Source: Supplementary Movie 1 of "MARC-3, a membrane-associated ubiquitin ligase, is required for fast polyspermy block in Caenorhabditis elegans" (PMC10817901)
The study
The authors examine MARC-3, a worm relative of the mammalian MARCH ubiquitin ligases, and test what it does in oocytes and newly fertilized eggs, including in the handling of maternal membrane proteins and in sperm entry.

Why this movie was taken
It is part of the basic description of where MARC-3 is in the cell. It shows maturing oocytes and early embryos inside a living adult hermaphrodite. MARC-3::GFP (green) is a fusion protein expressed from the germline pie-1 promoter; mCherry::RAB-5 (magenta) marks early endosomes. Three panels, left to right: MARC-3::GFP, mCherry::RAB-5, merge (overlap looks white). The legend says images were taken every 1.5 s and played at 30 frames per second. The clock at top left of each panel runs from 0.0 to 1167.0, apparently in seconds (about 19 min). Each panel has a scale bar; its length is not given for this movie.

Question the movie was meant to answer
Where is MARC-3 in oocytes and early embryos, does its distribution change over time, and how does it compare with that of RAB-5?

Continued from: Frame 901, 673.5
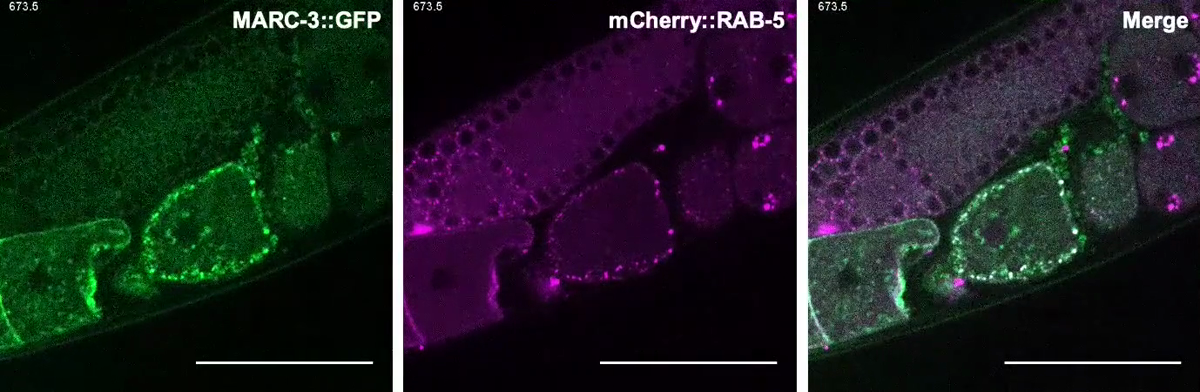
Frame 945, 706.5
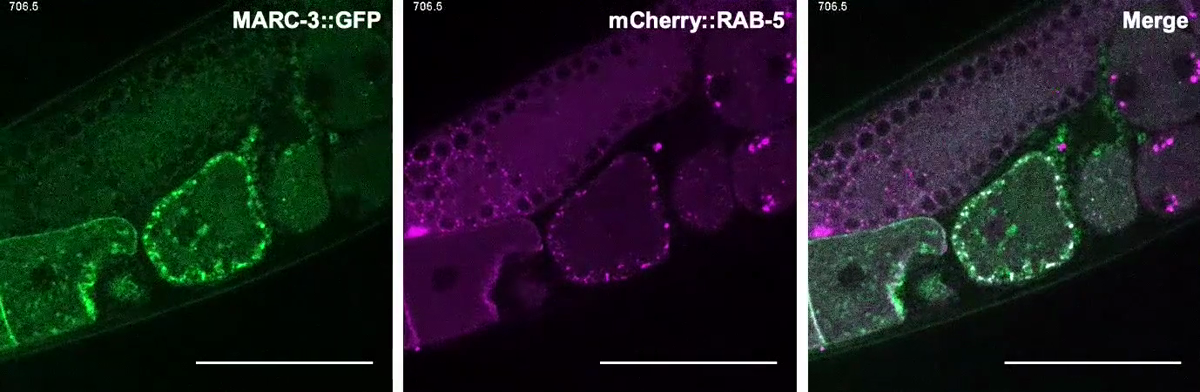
The former -1 oocyte has probably cleared the constriction that was squeezing its rear. Its tapered rear fills out steadily into a rounded end, and the cell becomes slightly shorter and deeper while its front changes little. This fits relaxation inside the spermatheca, with the neck closing behind, although neither the spermathecal wall nor a sperm can be seen. The MARC-3-positive mass stays behind, now clearly separate from the oocyte and facing -2. The bright RAB-5 clump at its oocyte-facing edge fades by about 700 s, leaving only a faint RAB-5 haze, so the clump and mass may be one germline fragment passing partly out of focus. Whether any of it came from this oocyte cannot be told.

MARC-3 spots, many shared with RAB-5, now outline most of the cortex. Their band stays several spots deep along the gonad-wall side even after the taper is lost. A tilted surface therefore explains it less well, strengthening the case for early endosomal uptake, though no spot can be followed inward. The deeper RAB-5-free MARC-3 clumps remain beside the nuclear region, which still largely excludes MARC-3, so enclosing membranes probably persist there.

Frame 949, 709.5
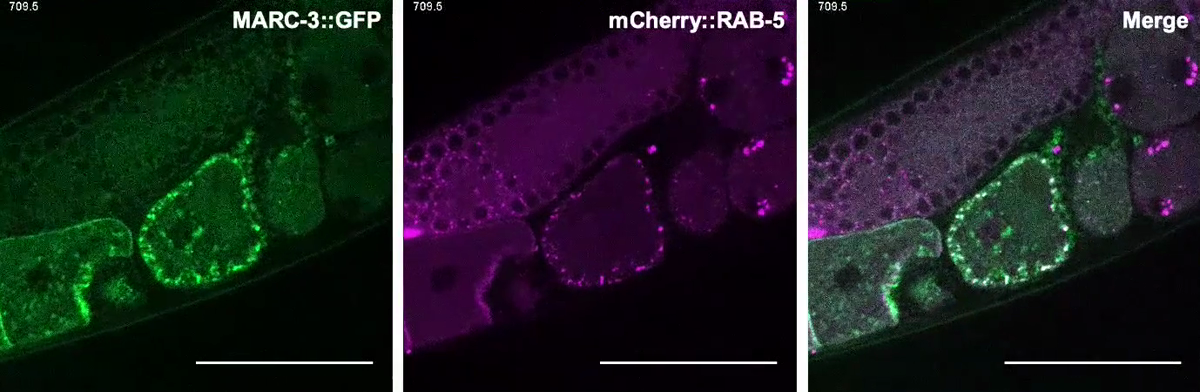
The newly ovulated oocyte does not visibly change in these 3 s. It keeps its rounded rear and broad front, and it shifts slightly along with the distal arm and -2, so the animal is moving rather than the oocyte advancing.

The short step is useful for the cortical compartments. Most MARC-3 spots, including those shared with RAB-5, keep their order and spacing around the cell, and the band along the gonad-wall side stays equally deep. These probable early endosomes are therefore still held near the cortex, and any inward transport is too slow to see here. Slight colour fringes on a few front spots are within what motion between channels could produce, so they do not show sorting.

The RAB-5-free MARC-3 clumps also stay in place beside the nuclear region, which still excludes MARC-3. They remain a separate compartment, with no sign of merging with the cortical pool, and fertilization is still not visible.

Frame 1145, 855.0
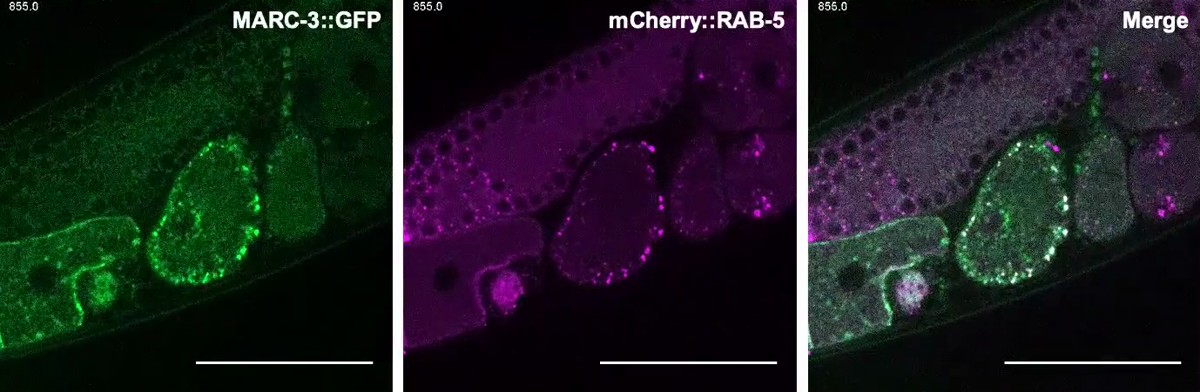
The ovulated oocyte is gathering MARC-3 and RAB-5 into sharper, endosome-like spots while the spermatheca probably moulds its shape. Its broad form narrows gradually into a tilted oval. Around it the cortical spots stand out more strongly from the rim between them, with MARC-3 and RAB-5 closely matched along the cortex, but their number does not clearly fall. The largest shared spots lie at the leading end, while the side facing the distal arm thins. Early endosomes could be collecting surface MARC-3, although bleaching or a changed optical section could also thin the rim. Almost no shared spots lie deep, so onward transport and fertilization are not shown.

The nuclear region now lies nearer the rear cortex, with the RAB-5-free MARC-3 clumps drawn into an arc on its inner side. In other C. elegans oocytes, fenestrated ER sheets enclose the meiotic spindle and hold organelles out through metaphase I (PMC12495482), so this is probably the spindle zone.

The embryo beyond, which began with many spots shared by both markers, now has almost none in its interior. Its RAB-5 haze is unchanged, so MARC-3 loss is likely, although a deeper section through the cell could hide cortical spots.

The mass cupped by -2 becomes round and carries RAB-5 as well as MARC-3, supporting a germline fragment. -2 keeps its smooth nucleus and MARC-3-lined membrane.

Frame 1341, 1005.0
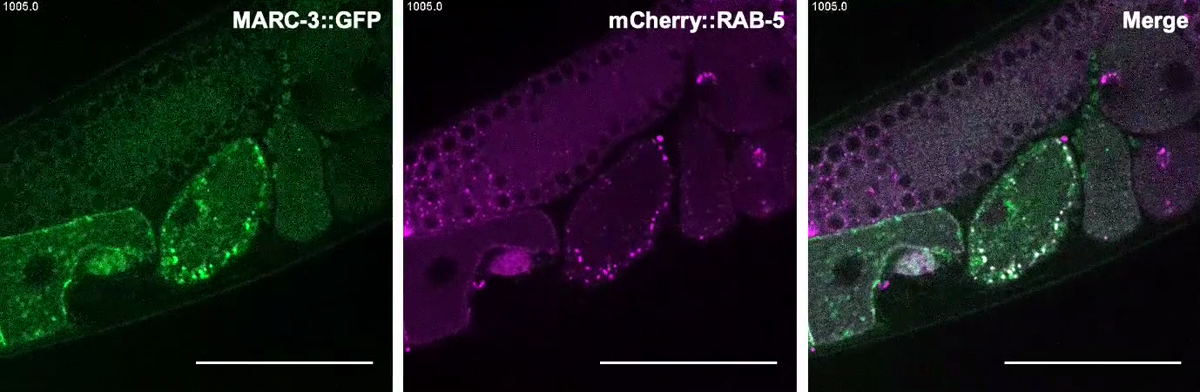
MARC-3 is probably being drawn further into the early endosomal pathway, while degradation is not yet apparent. Along the wider end of the ovulated oocyte, spots shared with RAB-5 gather from about 930 s into a band several spots deep, and the rim facing the distal arm stays sparse. Because this lasts through 1005.0, inward movement from the surface is more likely, though the cell's changing tilt could also expose more cortex, and bright spots remain.

The oocyte narrows steadily into a slanted spindle, and the cell beyond it lengthens and develops a waist, so the reproductive tract is probably squeezing both. The MARC-3-excluding nuclear zone stays near the distal-arm-facing cortex and ends elongated, with the RAB-5-free MARC-3 arc still beside it. That fits a meiotic spindle zone, but chromosomes and sperm are unlabelled.

The cell -2 rounds its front and presses the germline fragment flatter, leaving RAB-5-rich bits behind. Its own MARC-3 stays on the membrane and in internal spots, so cortical clustering remains confined to the ovulated cell.

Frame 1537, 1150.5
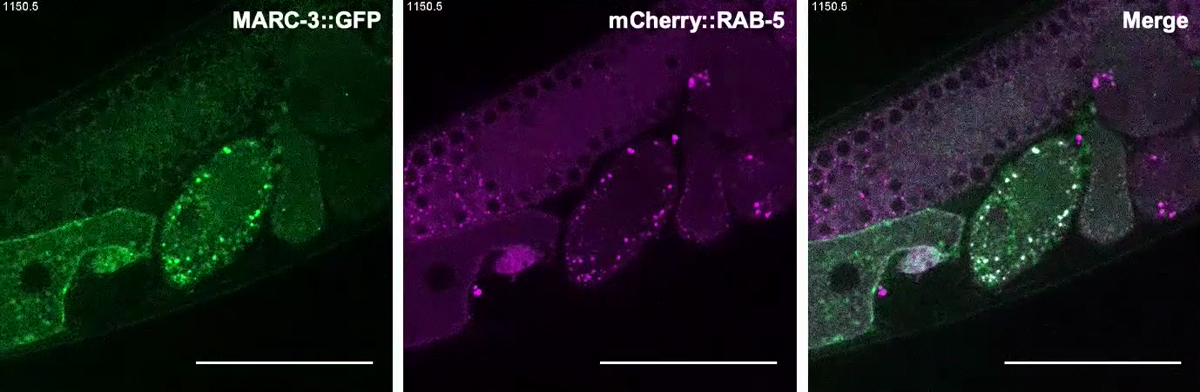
MARC-3 is now concentrated in discrete early-endosome-like compartments around most of the ovulated cell. The fine rim between spots is largely gone. What remains are well-separated spots, many shared with RAB-5, and some lie a short way inside the cortex. The side facing the distal arm, sparse at 1005.0, also carries shared spots from about 1077 s, so that earlier asymmetry was probably partly tilt or section. The number of cortical spots is about the same at the start and end of this interval, so fusion into fewer, larger endosomes is not supported here, and no merger can be followed. The spots stay bright, so degradation in this cell is not apparent.

The RAB-5-free MARC-3 arc beside the nuclear zone persists until about 1077 s, then breaks into faint specks, while the zone itself remains recognizable. This could be internal membranes reorganizing during meiosis, or the structure leaving focus.

The embryo beyond develops a narrower neck, probably from squeezing by the tract, and stays nearly free of bright MARC-3 spots, while -2 keeps its MARC-3-lined membrane and internal spots, so the redistribution remains specific to the ovulated cell.

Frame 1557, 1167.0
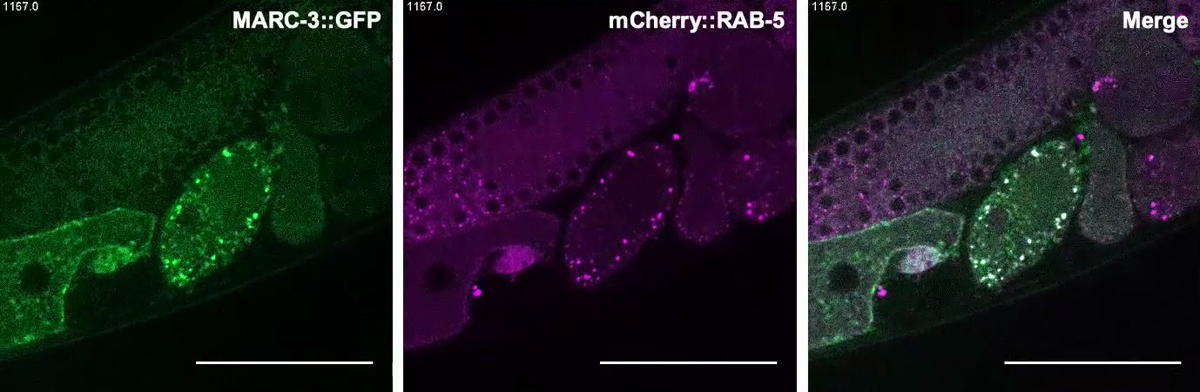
The ovulated cell ends the movie holding MARC-3 in early-endosome-like compartments at and just inside its cortex. Over these 16.5 s most spots shared with RAB-5 keep their order, spacing and brightness. A few on the side facing the next cell shift slightly against each other, but no merger or deep inward run can be followed. The pool therefore turns over slowly, and degradation in this cell is not shown.

The nuclear zone still lies near the rear cortex, with only faint RAB-5-free MARC-3 specks along its inner side. The bright arc has not returned, so either the membranes there have rearranged or that part of the cell remains out of focus.

The waisted embryo beyond has only weak MARC-3 and fine specks, and the RAB-5 spots left at its edge lack obvious MARC-3. The same embryo carried many spots with both markers at the start, and its diffuse MARC-3 has fallen faster than that of the distal germline, while its RAB-5 level has not changed. It has therefore probably lost MARC-3 during the movie, although the section now passes deeper through it. Meanwhile -2 keeps its MARC-3-lined membrane. Read together, the cells suggest that MARC-3 moves from the surface to early endosomes around ovulation and is lost in the following stage; fertilization itself is not seen.

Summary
Oocytes grow in single file; the oldest (-1) matures, is ovulated and rebuilds its surface. At 0.0, MARC-3 lines oocyte membranes and marks internal spots that lack RAB-5. RAB-5 already fills the -1 nuclear region to the cytoplasmic level, while -2 excludes it, so the -1 envelope is probably already fenestrated. Internal MARC-3 spots dim over about the first minute in both cells, more so in -1, so maturation alone need not explain it. From about 300 to 367.5, -1 rounds up and its surface MARC-3 and RAB-5 become beaded, with beads increasingly shared; this is clear by 447.0. The cell separates from -2 at about 496–520, stretches from about 568, and by 706.5 has probably been drawn into the spermatheca by sheath contraction. MARC-3 then sharpens into separated spots closely matched to RAB-5 as the fine rim between them is largely lost (855.0–1167.0). This fits slow uptake into early endosomes, although no spot was followed inward. The embryo beyond, spotted with both markers at 0.0, has almost no shared spots by 855.0. Fertilization was not seen, because sperm and chromosomes are unlabelled.

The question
The movie largely answers it. It clearly places MARC-3 on the plasma membrane and internal compartments of oocytes (0.0), and clearly shows redistribution in the cell being ovulated. Membrane overlap with RAB-5 becomes overlap in discrete cortical spots (447.0, 706.5, 1167.0), while -2 keeps its membrane lining, so bleaching alone does not explain the change. Some MARC-3 structures lack RAB-5 throughout. The embryo half is weaker but present: the neighbouring embryo loses its shared spots, and its diffuse MARC-3 falls faster than the distal germline's while its RAB-5 holds steady. Loss of MARC-3 is likely, but the section through that embryo changed, and degradation itself has no marker. Overlap at this resolution does not prove MARC-3 is inside endosomes.

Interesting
First, MARC-3 and RAB-5 cluster at the cortex before ovulation (367.5–447.0), so maturation, rather than sperm entry, may start the change. I am fairly confident of the timing, less of uptake. Imaging with labelled clathrin or dynamin in spermless females, with maturation induced by sperm protein, would test this.

Second, RAB-5-free MARC-3 clumps gather beside the nuclear or spindle zone (706.5–1005.0), fading to specks after about 1077. They could be ER, Golgi or another secretory compartment, separate from the endocytic pool. I am confident they lack obvious RAB-5, but unsure of their identity; ER and Golgi markers, with labelled chromosomes, would resolve it.

Third, RAB-5 is present in the -1 nuclear region from 0.0, while MARC-3 stays largely out to the end, though its exclusion weakens from about 520. In other C. elegans oocytes, ER sheets enclose this region and bar organelles through metaphase I while soluble proteins cross (PMC11222656, PMC12495482), so the two markers probably separate envelope fenestration from loss of the ER enclosure. Confidence is moderate, since focus varied; co-imaging an ER marker, a lamin and a soluble fluorescent protein would test the order.

